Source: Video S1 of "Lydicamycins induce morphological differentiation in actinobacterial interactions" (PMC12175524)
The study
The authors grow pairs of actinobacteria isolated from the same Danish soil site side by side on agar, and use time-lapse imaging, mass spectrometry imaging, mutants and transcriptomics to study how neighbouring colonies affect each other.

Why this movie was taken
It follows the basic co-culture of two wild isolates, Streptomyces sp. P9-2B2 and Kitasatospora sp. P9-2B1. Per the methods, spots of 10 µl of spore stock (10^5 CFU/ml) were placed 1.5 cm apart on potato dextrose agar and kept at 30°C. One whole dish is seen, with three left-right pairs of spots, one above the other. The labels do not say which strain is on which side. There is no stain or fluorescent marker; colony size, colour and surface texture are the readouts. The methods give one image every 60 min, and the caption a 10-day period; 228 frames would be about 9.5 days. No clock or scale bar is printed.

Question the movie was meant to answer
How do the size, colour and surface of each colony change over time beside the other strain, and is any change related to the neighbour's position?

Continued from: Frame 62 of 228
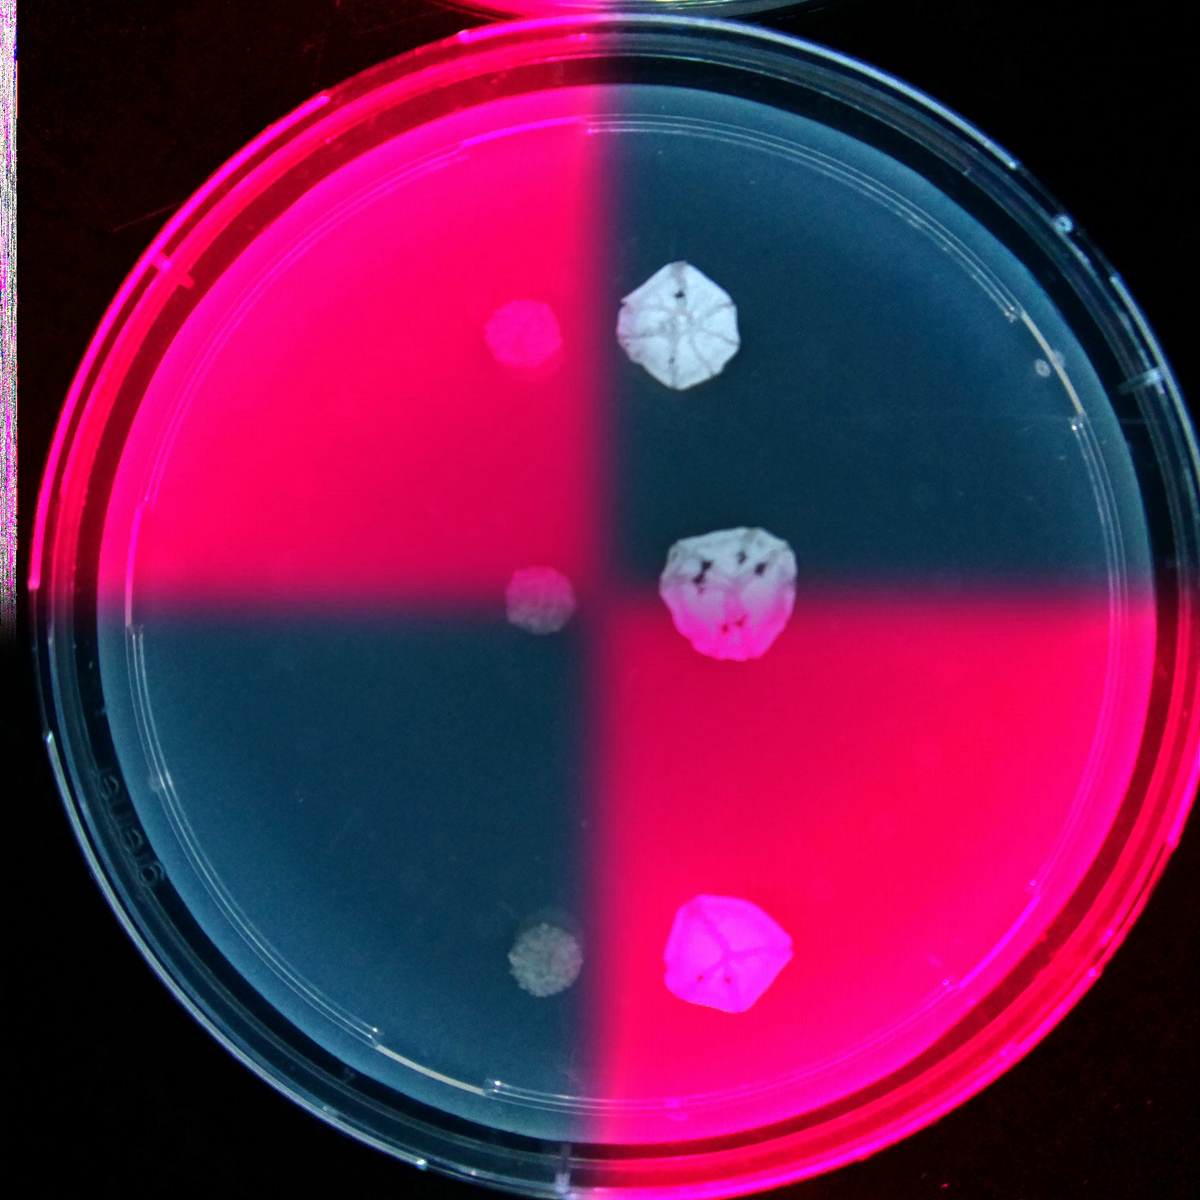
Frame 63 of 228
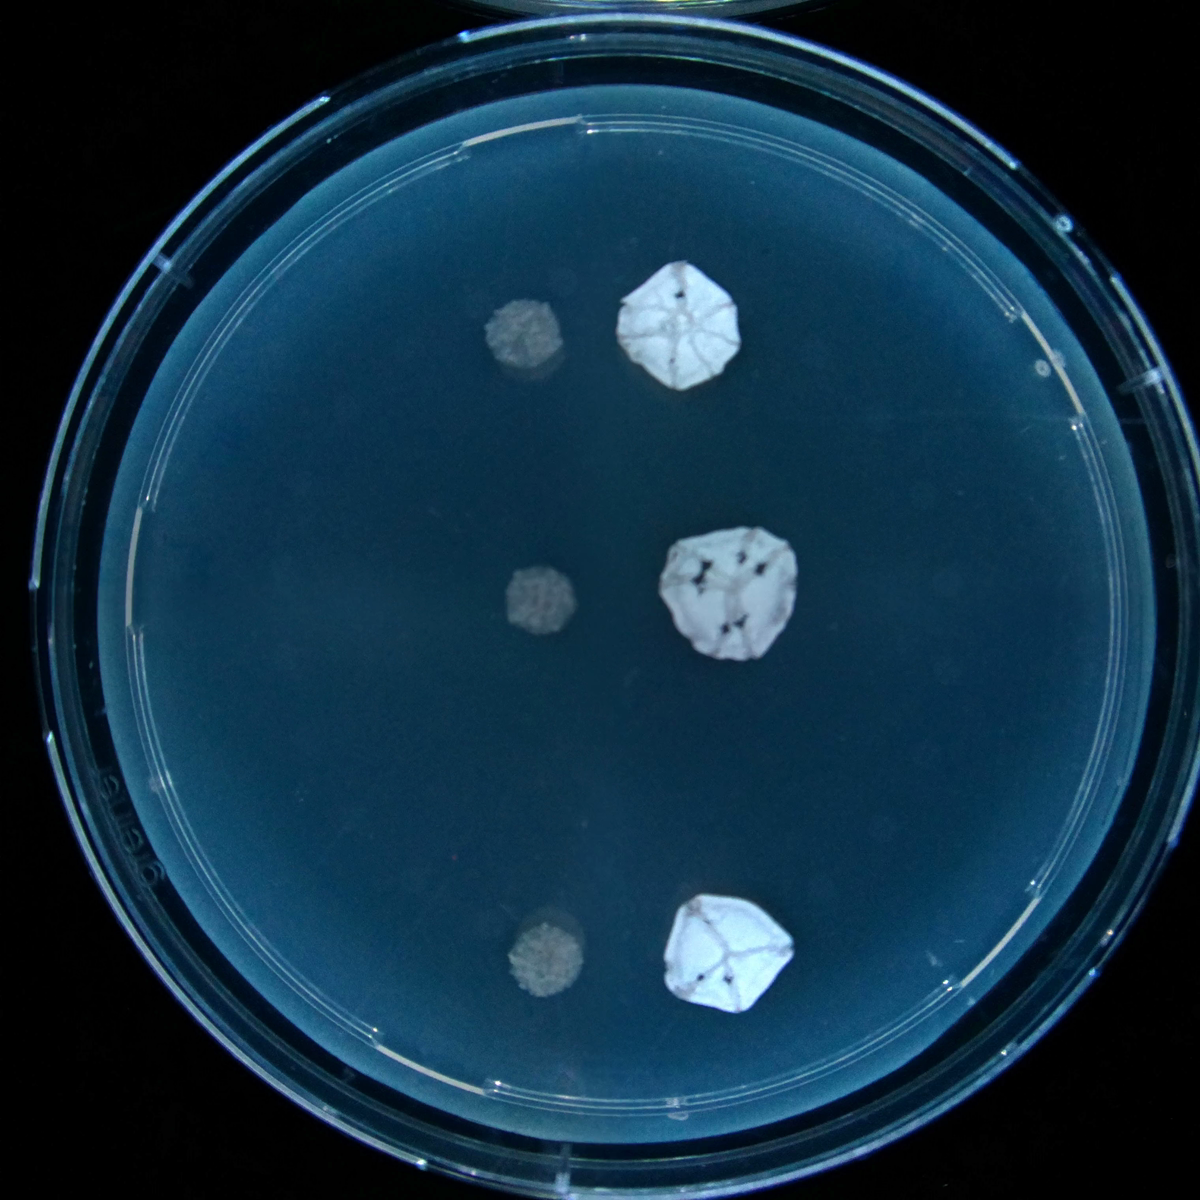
Neither strain visibly advances in this hour. The right-hand colonies keep the same outlines, and the lower one, whose surface could not be judged an hour ago, again shows white cover, probably aerial hyphae, over nearly all its facets. The middle colony remains the least uniform, with greyer mycelium along its ridges and parts of its rim. Ridges and angular dark patches hold their positions and stay unwhitened, so the aerial layer has not bridged them. That fits gaps or bare mycelium, though one hour is too short to exclude persistent fluid or pigment.

The left-hand colonies stay compact and knobbly, with no white aerial layer. The abrupt tint has vanished without leaving a stain or graded halo, confirming a camera fault, since a pigment in agar could not clear so quickly or completely. Neither colony shows a difference favouring the side facing its partner, so no directional response is visible yet.

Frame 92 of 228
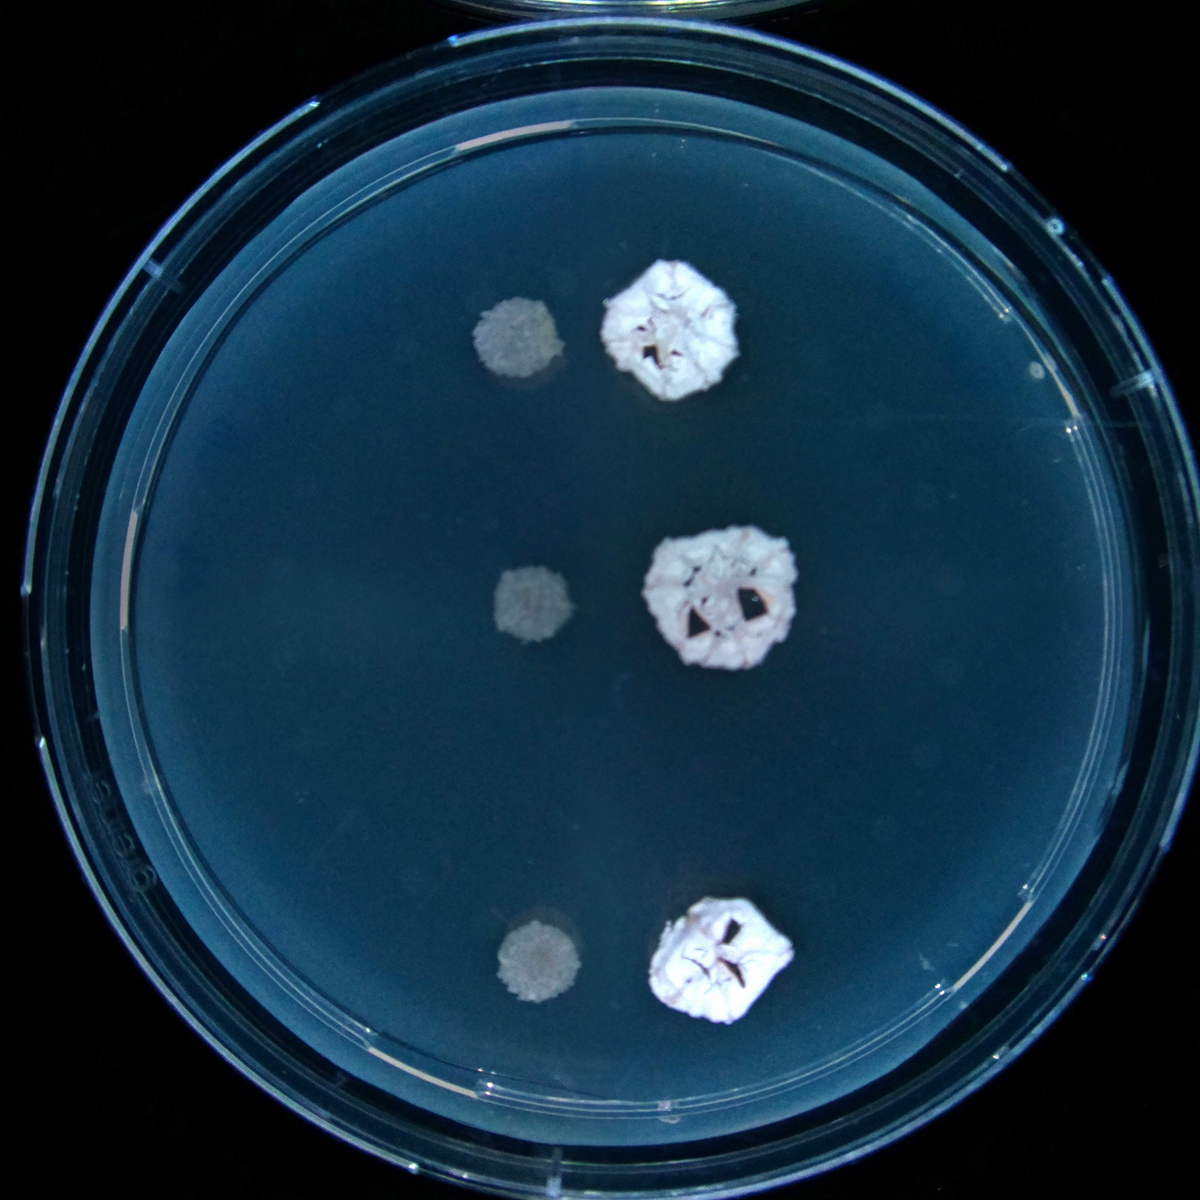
The left-hand strain shows the first change tied to its neighbour's side. In the closest, upper pair, the rim facing the partner takes on a faint yellow tint in the last 3 hours or so, while the far side and the other two left-hand colonies stay grey. This is probably new pigment. The same rim carries a small outgrowth toward the partner, but one colony is too little to infer attraction. All three left-hand colonies gain roughly 0.7 to 1 mm and become finer-textured, still without aerial cover.

The right-hand mycelium spreads slowly and then tears as its mat stiffens and strains. Its colonies widen by about 1 mm, and their polygonal rims become lobed as the edge buckles. Most ridges whiten, supporting the earlier idea that aerial growth there was only delayed, and several old dark patches shrink or close.

New sharp-edged openings appear in the last 10 hours, first in the lower colony, then the middle and upper ones. Their straight edges and agar-dark interiors favour ruptures over fluid or pigment, probably driven by growth in an anchored mat, with drying a possible contributor. Orange-brown torn edges suggest pigmented substrate mycelium beneath the white layer. A lone Streptomyces P9-2B2 colony, filmed separately, whitens and tears in the same way, so tearing needs no neighbour and the right-hand strain is probably the Streptomyces.

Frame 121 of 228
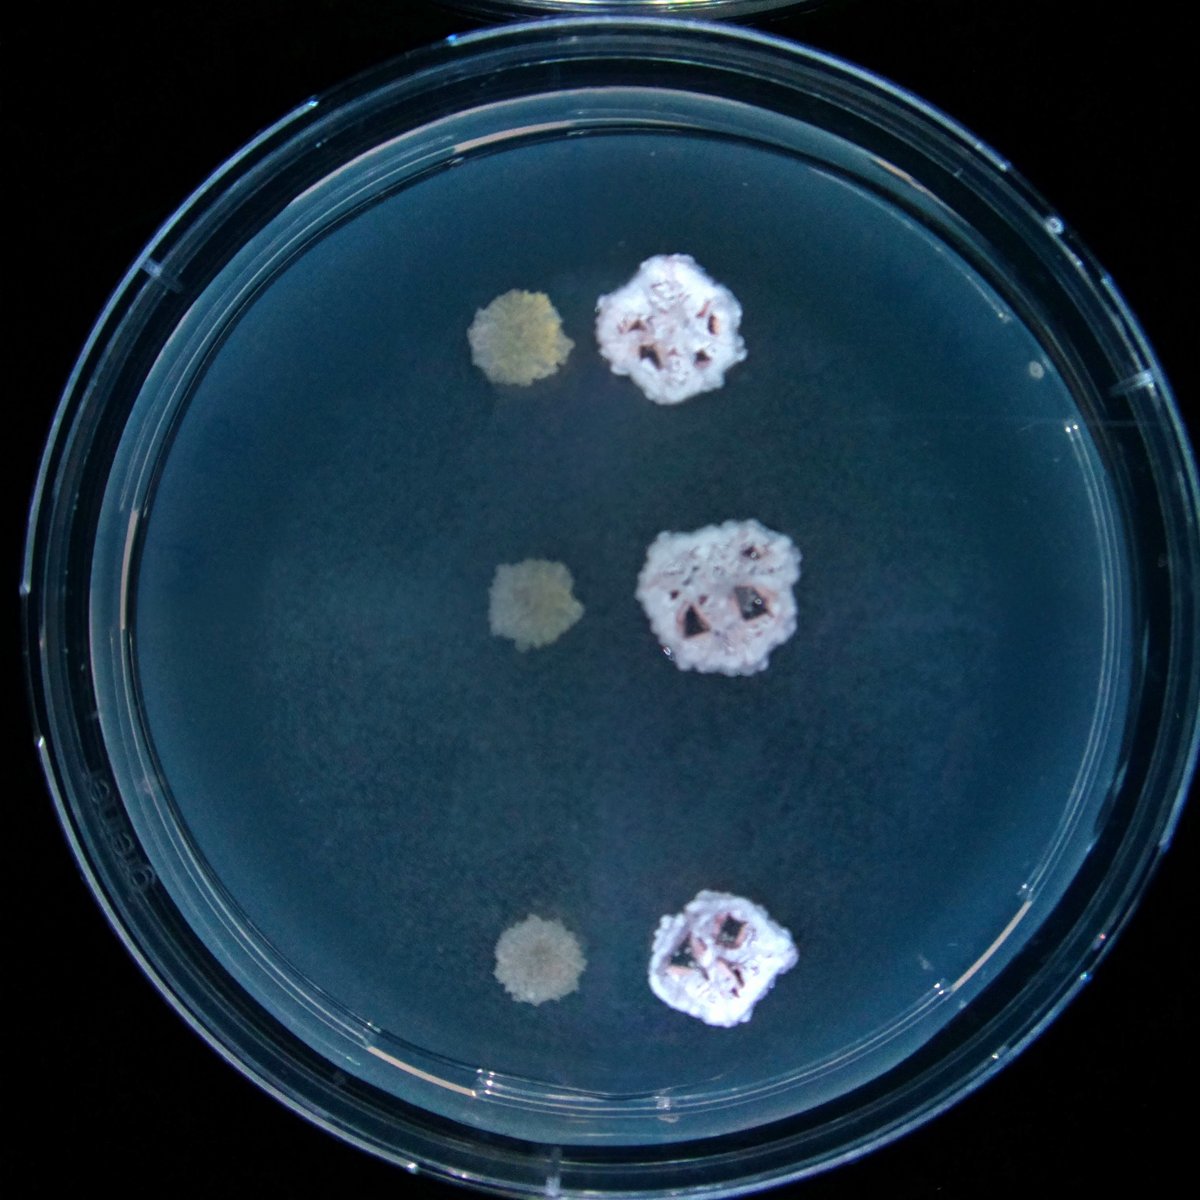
The left-hand strain spreads its yellow pigmentation as a wave from the side facing its neighbour. In the closest, upper pair, the tint that had just begun at the near rim is distinct within about 5 hours and reaches the far side about 20 hours after it started. The middle colony starts 12 to 15 hours later than the upper one, again on its near side; the lower one remains mostly greyish-brown, with at most a faint near-side tint at the end. This graded spread fits a diffusible influence on pigment timing, although nutrient depletion, a pH shift or uptake of a partner compound could produce it too. Distance may explain why the upper pair leads, but not the lower pair's delay, since its gap is similar to the middle pair's.

In a second co-culture of the paper, with Streptomyces P9-2B2 on the opposite side of another Kitasatospora, the larger two partner colonies also yellow from the side facing it. That makes a fixed gradient across the dish, such as lighting or drying, an unlikely cause of the direction.

The left-hand colonies gain about 1 mm, so pigmentation accompanies continued growth. The right-hand mats widen slightly and keep rupturing, while grey texture in some older openings suggests regrowth or fluid. The new graininess over the agar is probably condensation.

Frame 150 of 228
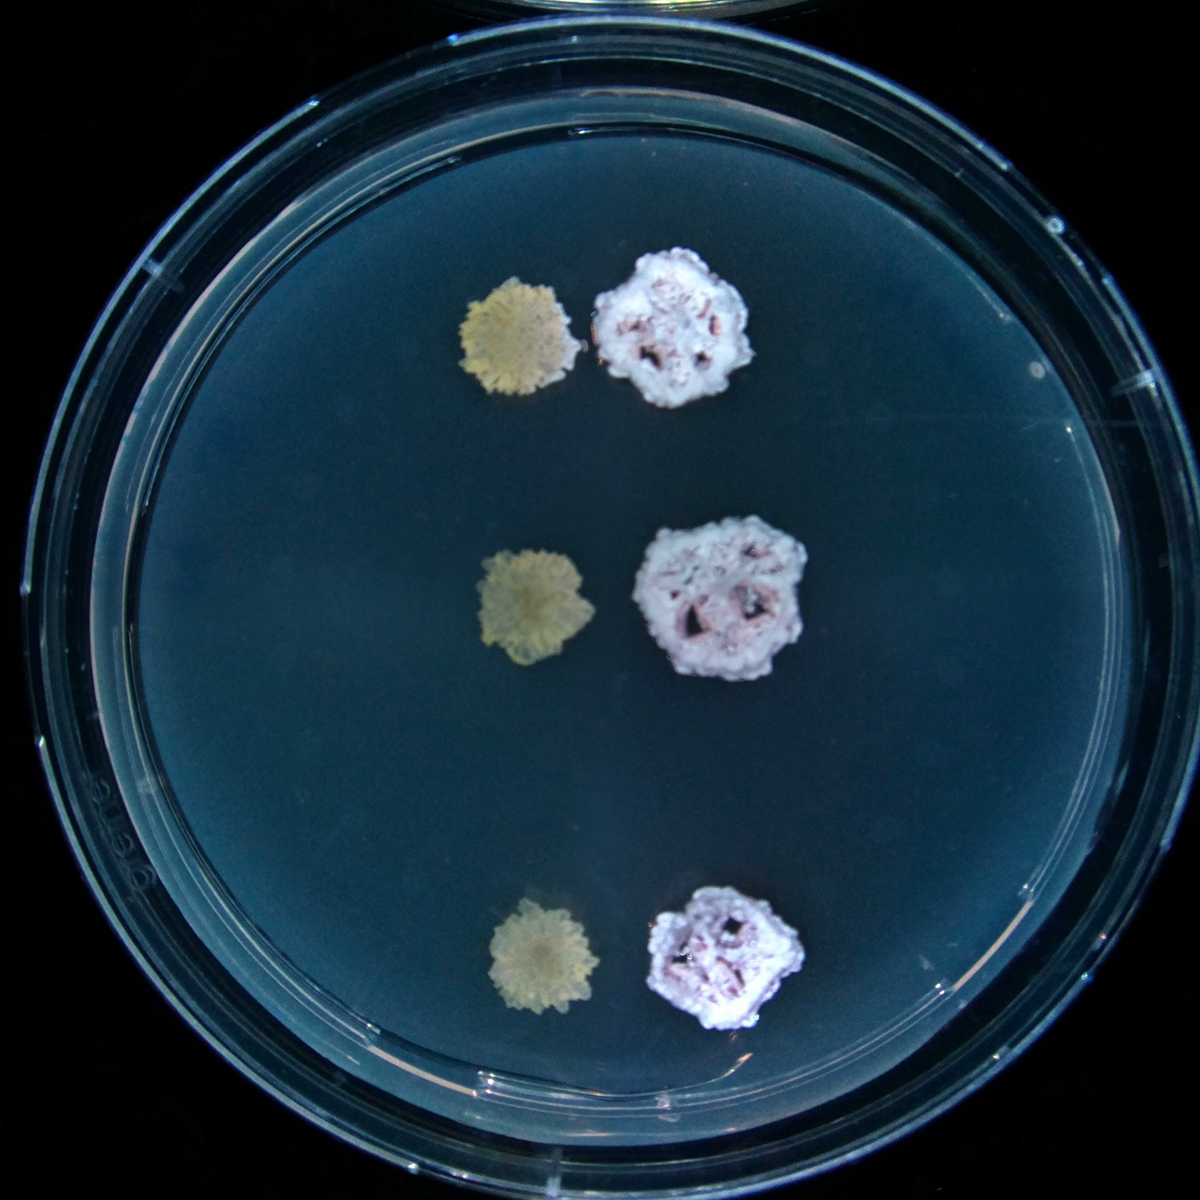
The left-hand strain is entering a later developmental phase, first where its neighbour is closest. In the upper pair, the yellow colony turns pale and speckled on its near side during the last 5 to 10 hours, probably as aerial hyphae cover the pigmented mycelium, though another surface deposit is possible. This follows the same route as the yellowing, which fits a partner-derived cue or local nutrient depletion.

Pigment now spans the middle colony and also takes over the lower one. There the near side leads the far side by about 10 hours, roughly half the lead seen in the other two, so the lower colony follows the same direction more weakly. All three therefore pigment from the partner's side, although age may bring pigment on anyway, with proximity advancing the timing.

The left-hand colonies widen by roughly 1.5 mm, faster than before, and the upper and middle ones push a lobe toward the partner, so neither is being held back at the interface. The upper gap narrows to well under 1 mm without clear contact. The right-hand mats gain less, and several tears shrink or fill, probably through regrowth.

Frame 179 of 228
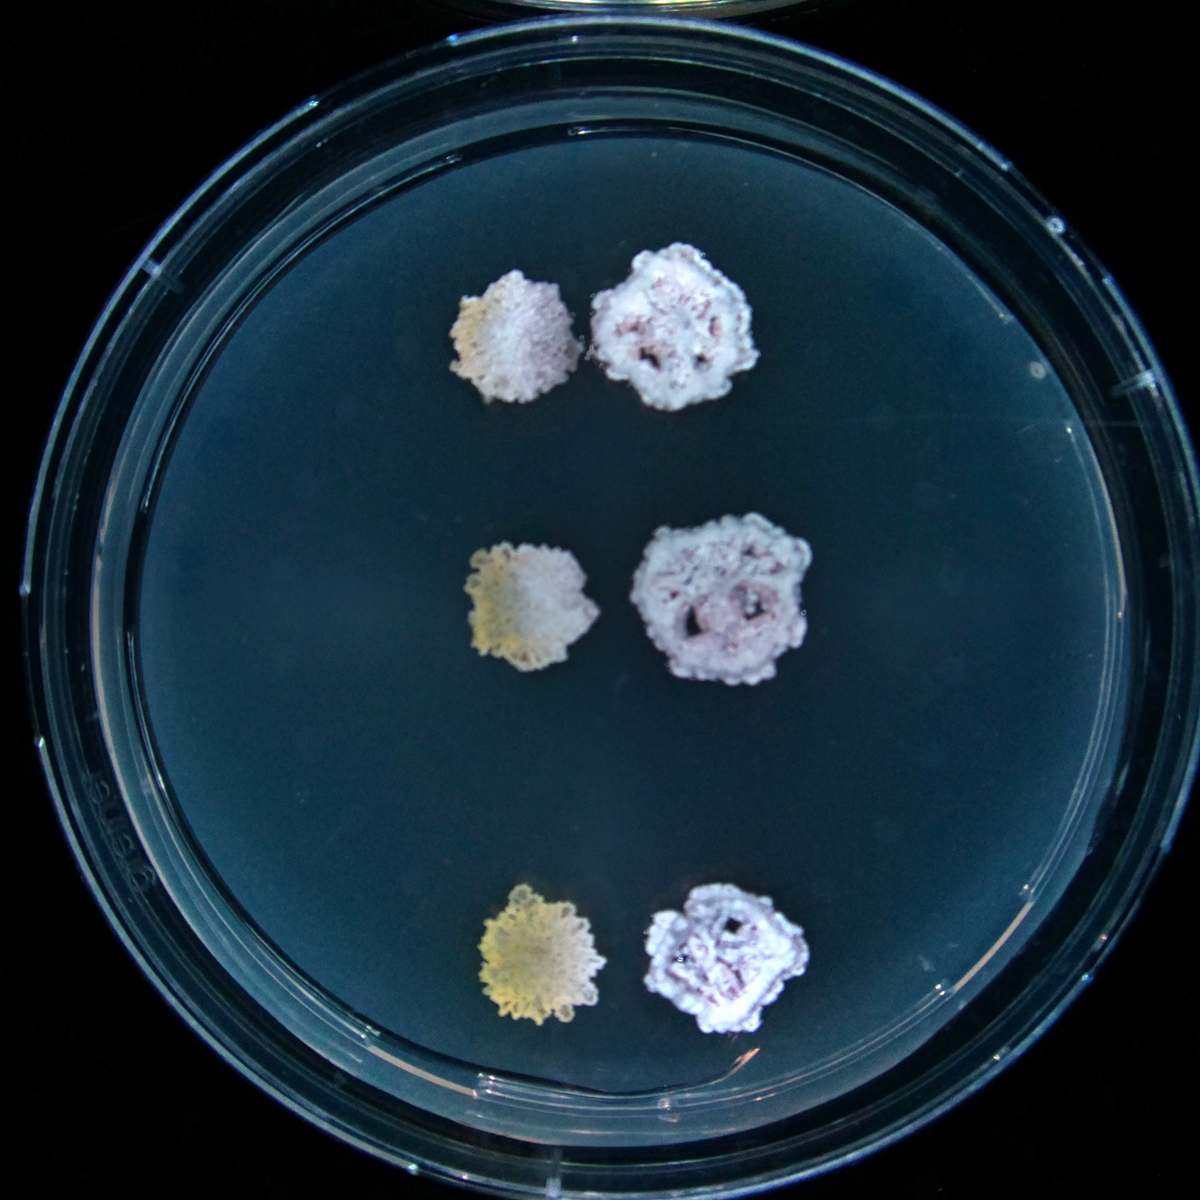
The left-hand strain is turning over to what are probably aerial hyphae, in a wave that starts on the side facing its neighbour. In the upper colony the pale, powdery layer moves from the near side across most of the surface, leaving yellow-orange mycelium mainly at the far edge. The middle colony begins about 5 to 10 hours into the interval and is roughly half covered; the lower one pales on its near side in the last 5 to 10 hours.

A further step follows behind the pale front in the upper colony: from about 6 hours before the end, its near side dulls to grey with dark specks while the centre is still whitening. This may be the start of spore maturation, though wetting or collapse of aerial hyphae could look similar. The order yellow, pale, grey thus moves across one colony as successive fronts.

All three colonies pale from the same side, as they yellowed. A diffusing metabolite, a pH change or nutrient depletion could all produce it.

The left-hand colonies gain about 1 to 1.5 mm, but the upper and middle ones now grow mostly away from the partner, and the upper gap stays open. This revises my earlier view that growth is not held back there: local inhibition, depletion or the developmental switch itself may slow it. The right-hand mats widen only slightly, without a near-side response.

